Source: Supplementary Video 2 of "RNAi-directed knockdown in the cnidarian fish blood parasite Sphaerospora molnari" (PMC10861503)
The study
The authors isolate blood stages of the myxozoan S. molnari from infected common carp, keep them in short-term culture at 26 °C, soak them in double-stranded RNA against one of two unusual actins (ACT1 or ACT2), and examine gene expression, protein, cytoskeleton and cell behaviour. ACT1 had earlier been linked to cell motility. Myxozoan stages have a cell-in-cell structure: primary cells contain secondary cells.

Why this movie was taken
It is the untreated control, with no dsRNA, at 48 h of culture, for comparison with ACT1 dsRNA and non-target GFP dsRNA cells at the same time. Live, unstained cells in a 96-well plate, inverted light microscope, 40× objective; grey levels are transmitted light and there is no fluorescent marker. Single panel with many cells. The methods give 29.97 frames per second for 60 s in total; the video was edited afterwards, so playback speed is uncertain, and many frames are duplicates. No clock is visible in the frames supplied. Scale bar 5 µm. The VEED.IO mark is a watermark; the last frame is black.

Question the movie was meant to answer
What do untreated blood stages do after 48 h in culture, in terms of movement, position and changes in cell shape or surface?

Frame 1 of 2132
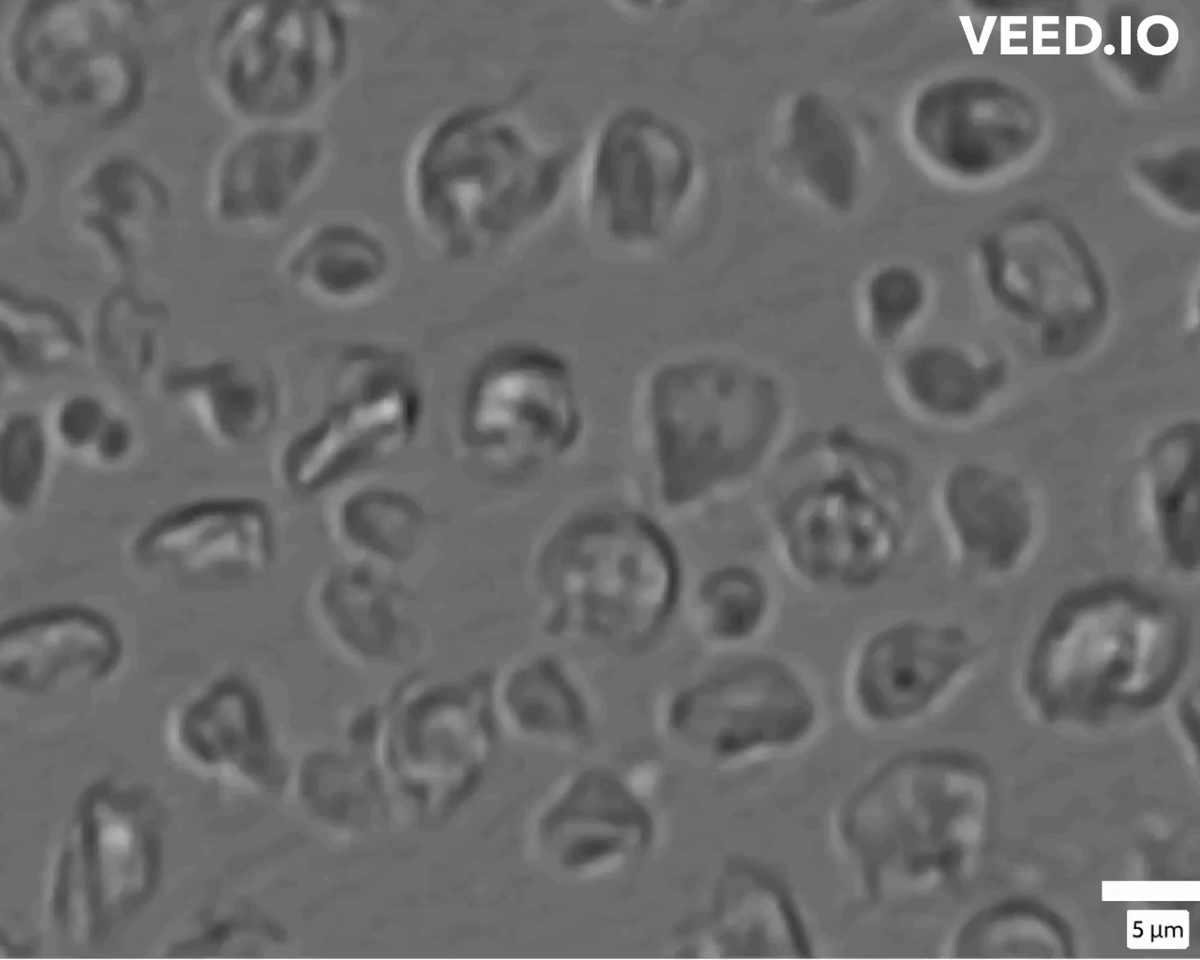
These are living blood stages of *Sphaerospora molnari*, a microscopic cnidarian that parasitises carp blood. Its primary cells carry secondary cells inside them, so the outer cell must move and reshape its surface while holding that living cargo. Earlier work described a constant membrane-fold-induced tumbling: folds rise from the primary cell, are quickly reabsorbed and rise elsewhere, and their push turns the cell on its own axis while it stays on the spot (PMC5159882). Actin 1 is concentrated in that outer cytoplasm, and the tumbling was proposed to help the parasite avoid host immune cells. Because these cells received no dsRNA, they set the 48 h baseline against which any loss of tumbling after ACT1 knockdown must be judged.

At this moment the population is dense and mixed in form. Several larger cells contain rounded bodies of contrasting refractility, probably secondary cells, though granules or vacuoles could look similar without a nuclear stain. Many cells depart from a sphere: one near the centre tapers to a corner, and others are elongated or drawn into points, as cells raising folds would be. Most of the small bodies are probably young stages, since doublets of one primary and one secondary cell, 2.4–4 µm across, usually dominate (PMC8833907); a few could be host remnants or fragments. Most outlines look intact, but a single frame cannot separate active deformation from fixed or deteriorating shape, nor establish motility.

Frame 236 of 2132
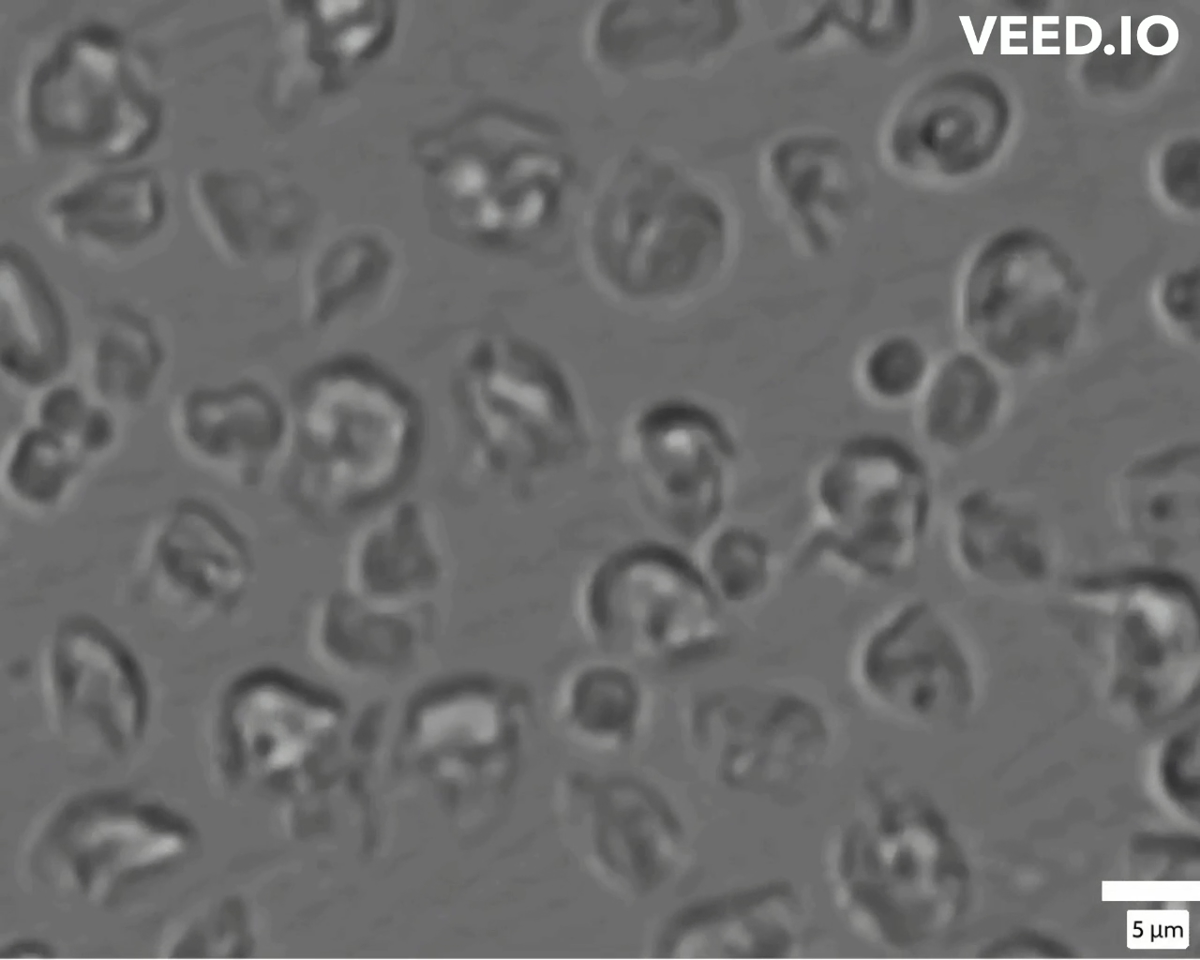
The parasites are reshaping and turning in place: at 48 h, untreated cells keep remodelling their surface but travel little. The corner-tapered cell near the centre broadens into a polygon, narrows to a spindle, then folds into a compact form with a dark cap. The rod-shaped cell to its left rounds up, while other cells extend and lose points or thin folds. A small cell at the lower right shows the turning best: a dark granule inside it sits near the middle, passes to the lower edge, climbs one side to the top and comes down again within about 110 frames, while the cell stays where it is. This fits the known tumbling, in which short-lived folds rotate the cell (PMC5159882).

Neighbours change out of step and mostly keep their relative places, so drift or flow is not the main cause of the shape changes. Probably, actin assembly and cortical contraction raise and withdraw the folds, and the rounded contents of larger cells are carried around with the turning cell.

Some small cells deform too, so they are probably living stages. A dark spherical body loses a short point it bore at the start and stays round while shifting about 3–4 µm, probably passively; it could be quiescent, a host remnant or debris.

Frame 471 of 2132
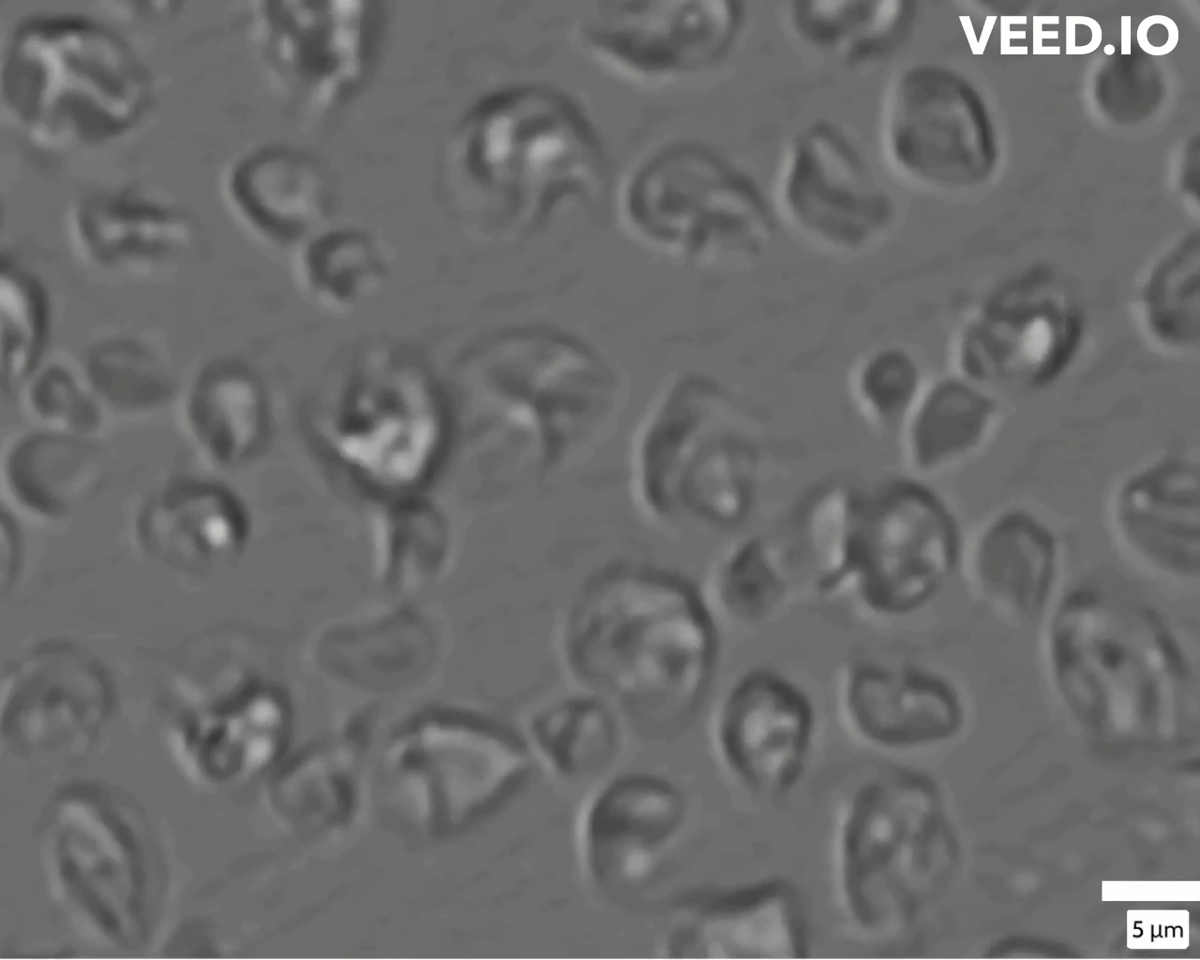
The parasites keep deforming reversibly, so the activity looks sustained, with no sign of decline over this interval. A large primary cell near the centre goes from domed to oval, stretches lengthwise, then rounds up again almost where it began. Its lower-left neighbour bends, smooths out, grows a ragged edge, then draws into a wedge with one sharp corner. Such recovery suggests a cortex that repeatedly builds and releases local tension, probably through actin turnover, rather than irreversible blebbing or lysis. The shifting bright contents fit inner cells or granules carried around as the cell tumbles.

Contacts are also changing: two small cells that were touching separate, and the upper one ends against a large neighbour. Net shifts remain around a cell diameter or less, as expected for cells that tumble without gripping a surface.

A small, initially round body becomes angular, showing that roundness can be a passing state. Even the dark sphere suspected to be inert now looks slightly tapered, weakening the debris reading without excluding a focus change.

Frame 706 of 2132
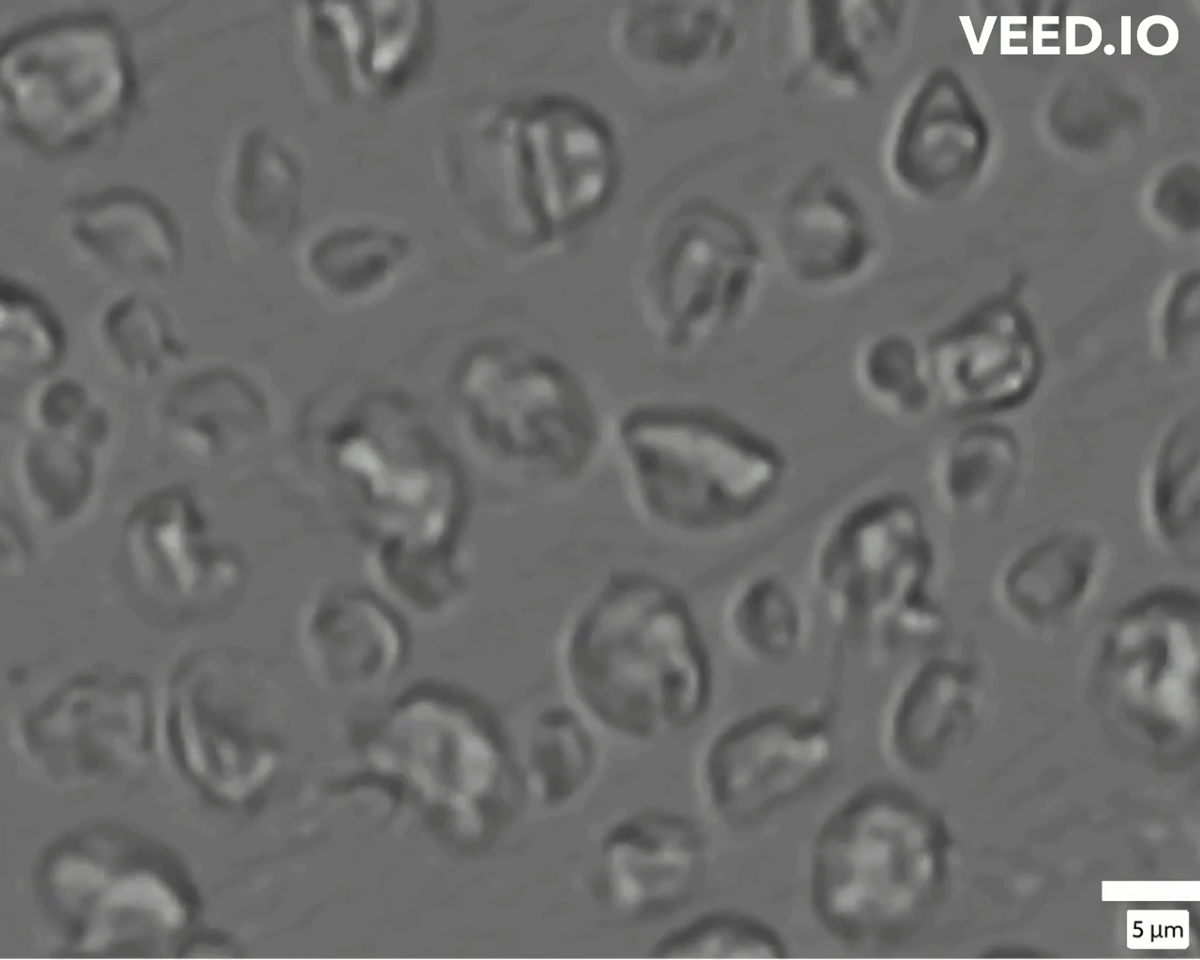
Primary cells are moving thin membrane extensions around their surfaces, adding local folding to the whole-cell shape change. The large cell right of centre first carries a pale flap facing the central cells, then a tapering projection on its lower flank, and finally a ragged skirt with fine trailing threads underneath. This fits the fold-sweeping described in earlier work, probably driven by actin, though rotation of the whole cell could carry a fixed fold around similarly. Its smaller neighbour becomes ragged, rounds, grows a square edge with a horn, then smooths again, so protrusions are still being withdrawn.

Two small cells at upper left touch again and then part, suggesting weak adhesion, while most cells stay near their places.

The dark sphere's earlier taper was probably a small attached knob: the pair now persists almost unchanged, so it gives little evidence of activity, and nothing here shows division.

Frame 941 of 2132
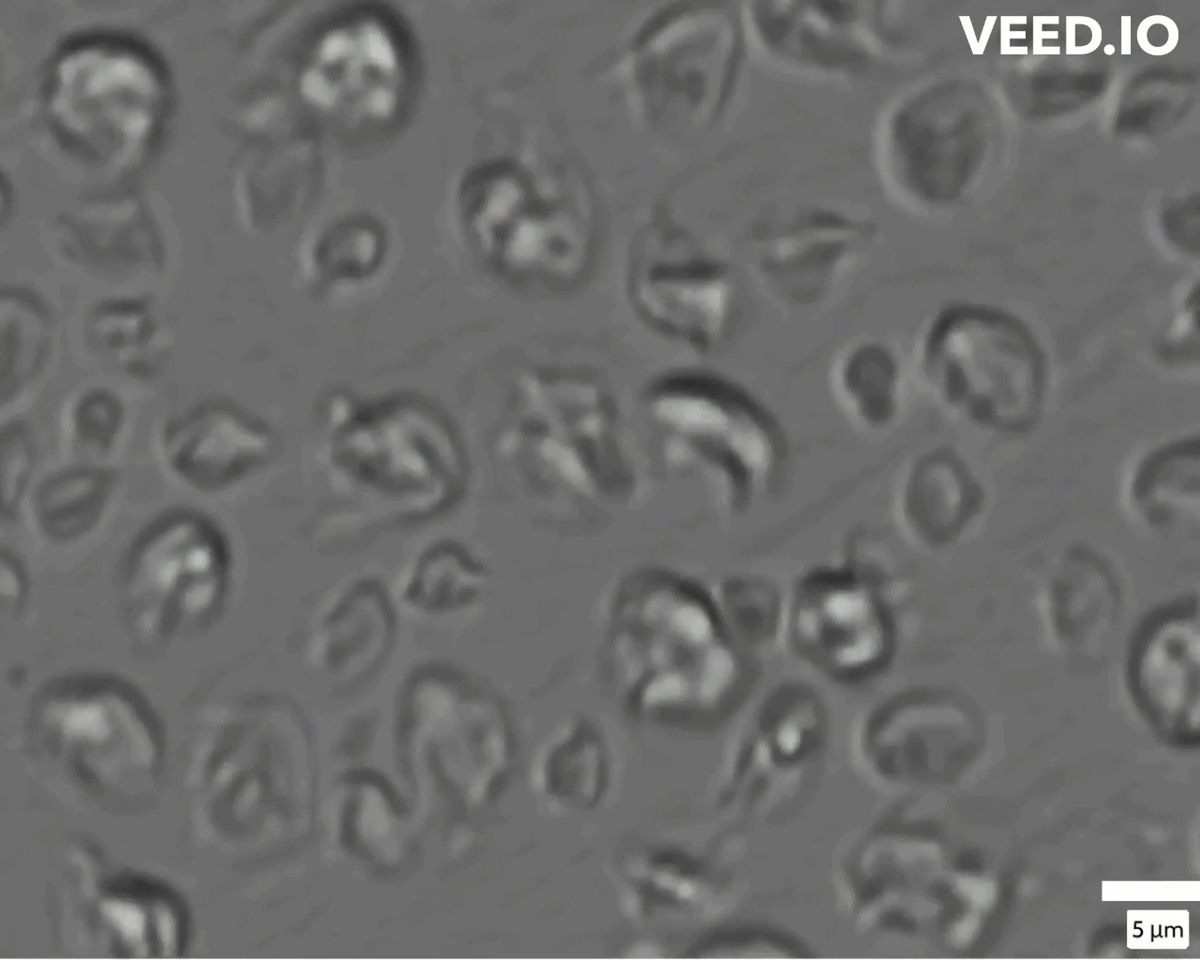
The parasites now cycle between compact, thick-looking forms and thin, spread ones, and in the central cell much of this is a flat body turning over. It goes from a wedge to a thin arch with a flap and a faint sheet; then the sheet tips up into a sharp bar, tilts, and reopens as an oval within about 25 frames, before a broad faint polygon and finally a crescent with a dark convex edge. So quick a passage from face to edge and back to face fits tumbling better than flattening and refolding, although the flap and crescent suggest that the sheet also bends. A focus change explains this poorly, because the dark sphere and its knob beside it stay almost unchanged.

A primary cell near the upper left draws out a tapering tail and rounds up again, so extension and retraction remain coupled, probably through local actin assembly and contraction.

The large cell that carried the ragged skirt shifts toward a small neighbour, which becomes lodged between two primary cells. This lasts longer than the brief contact the central cell makes with its left neighbour, but crowding or weak adhesion could explain it. Movement across the well remains slight.

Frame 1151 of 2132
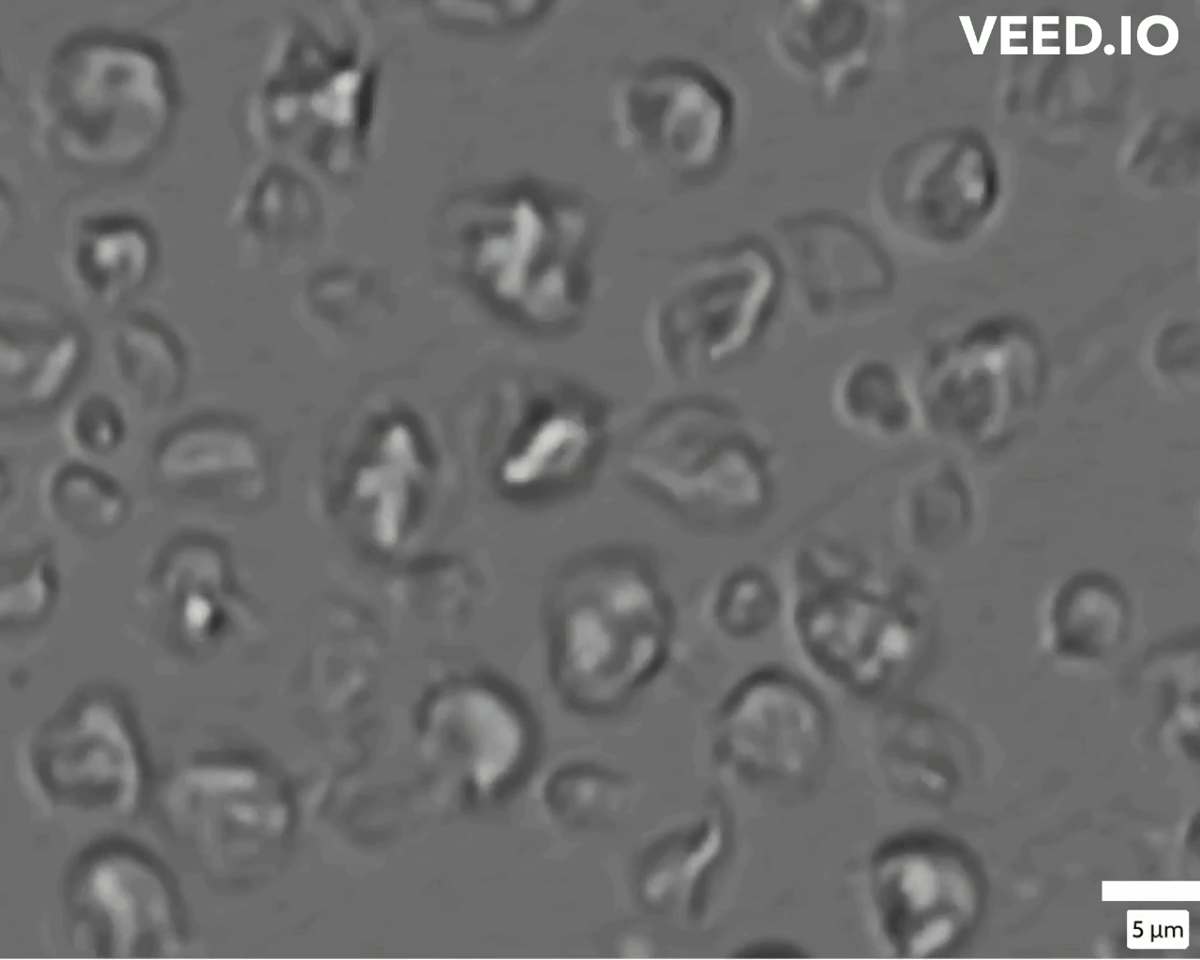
The parasites keep switching between spread and compact forms, each on its own schedule. The central cell stays a narrow, thick-edged crescent at first, then opens into a leaf, becomes a lobed block, and spreads into a thin dome with a fine drawn-out tip. Its left neighbour does the reverse, condensing from a spread form and staying mostly compact around bright, shifting contents. These opposite changes in adjacent cells rule out a shared focus change; each cell is folding and probably tumbling independently, so some of the change may be a cell showing first its edge and then its face.

Protrusions are brief: the former ragged-skirt cell raises and loses a finger, while a large upper-left cell repeatedly draws out a tail from its lower side and ends nearly round. Perhaps one cortical region is favoured for a while, although these cells are known to have no fixed leading edge (PMC5159882).

The small cell lodged between two primary cells is now free and round as its larger neighbour reshapes and shifts away, so crowding or weak adhesion fits better than stable attachment. The dark sphere's knob swings to a new angle, possibly passively.

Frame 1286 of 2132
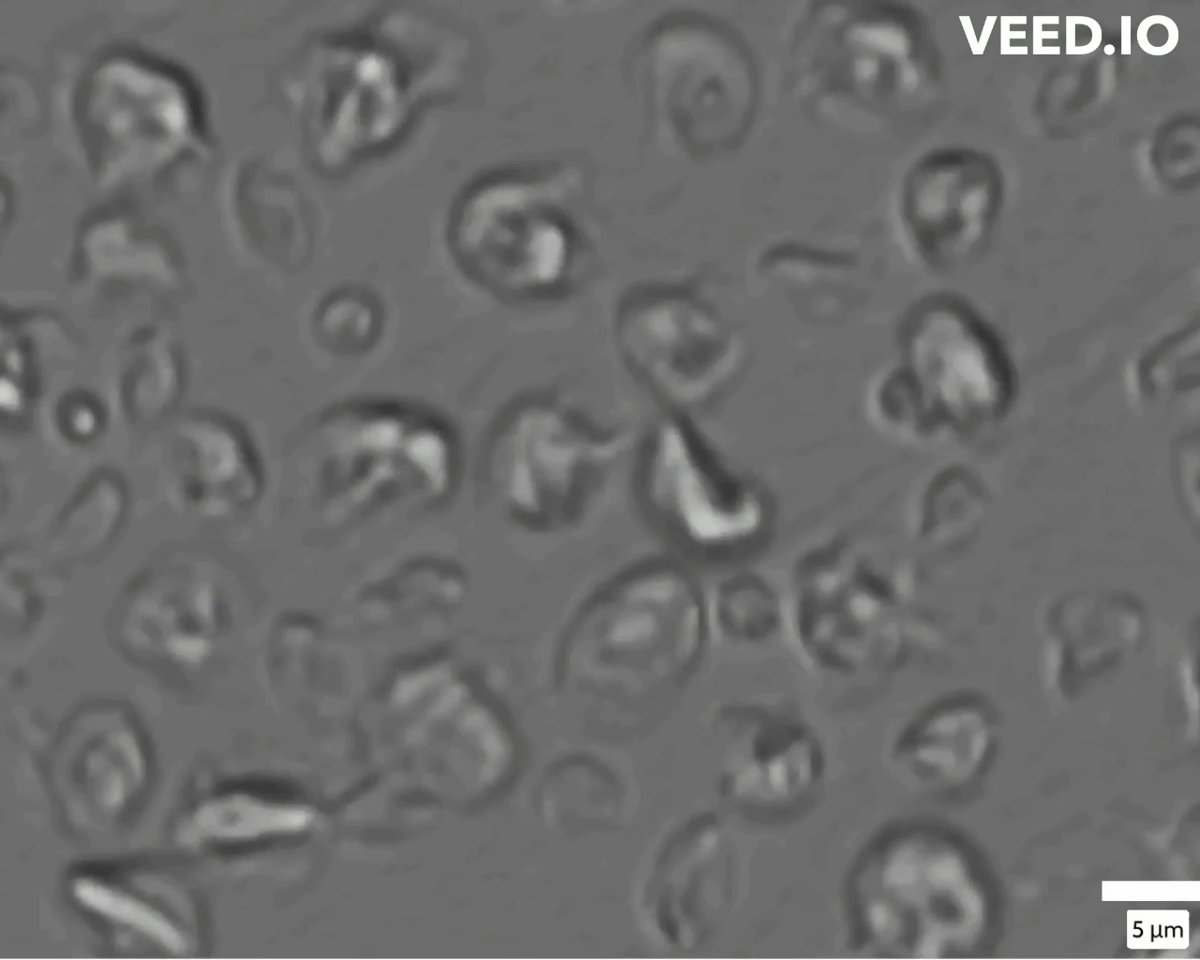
The parasites keep exchanging spread and compact forms without settling into either. The central pair now reverses roles: the left cell lengthens from its compact form into a spindle, opens into a faint polygon, then draws out a horn toward its neighbour. The central cell stays broad at first, then becomes a dense wedge whose tip reaches the cell above. Each cell can thus enter and leave both appearances, as expected if it raises and absorbs folds while turning between edge-on and face-on; the horn and the reaching tip, which extend the outline, must be real protrusions, probably actin-driven.

The primary cell below them stretches out, extends a point that meets a small round cell, then withdraws to an oval, leaving that cell almost in place. Such a brief touch suggests weak adhesion. The dark sphere and its knob shift slightly while pressed against a reshaping neighbour, so they are probably carried passively.

One pale cell thins from a sheet to a narrow line, as a flat body turning edge-on would. By contrast, the large upper-left cell keeps a pointed corner for much of the interval, so some protrusions outlast others.

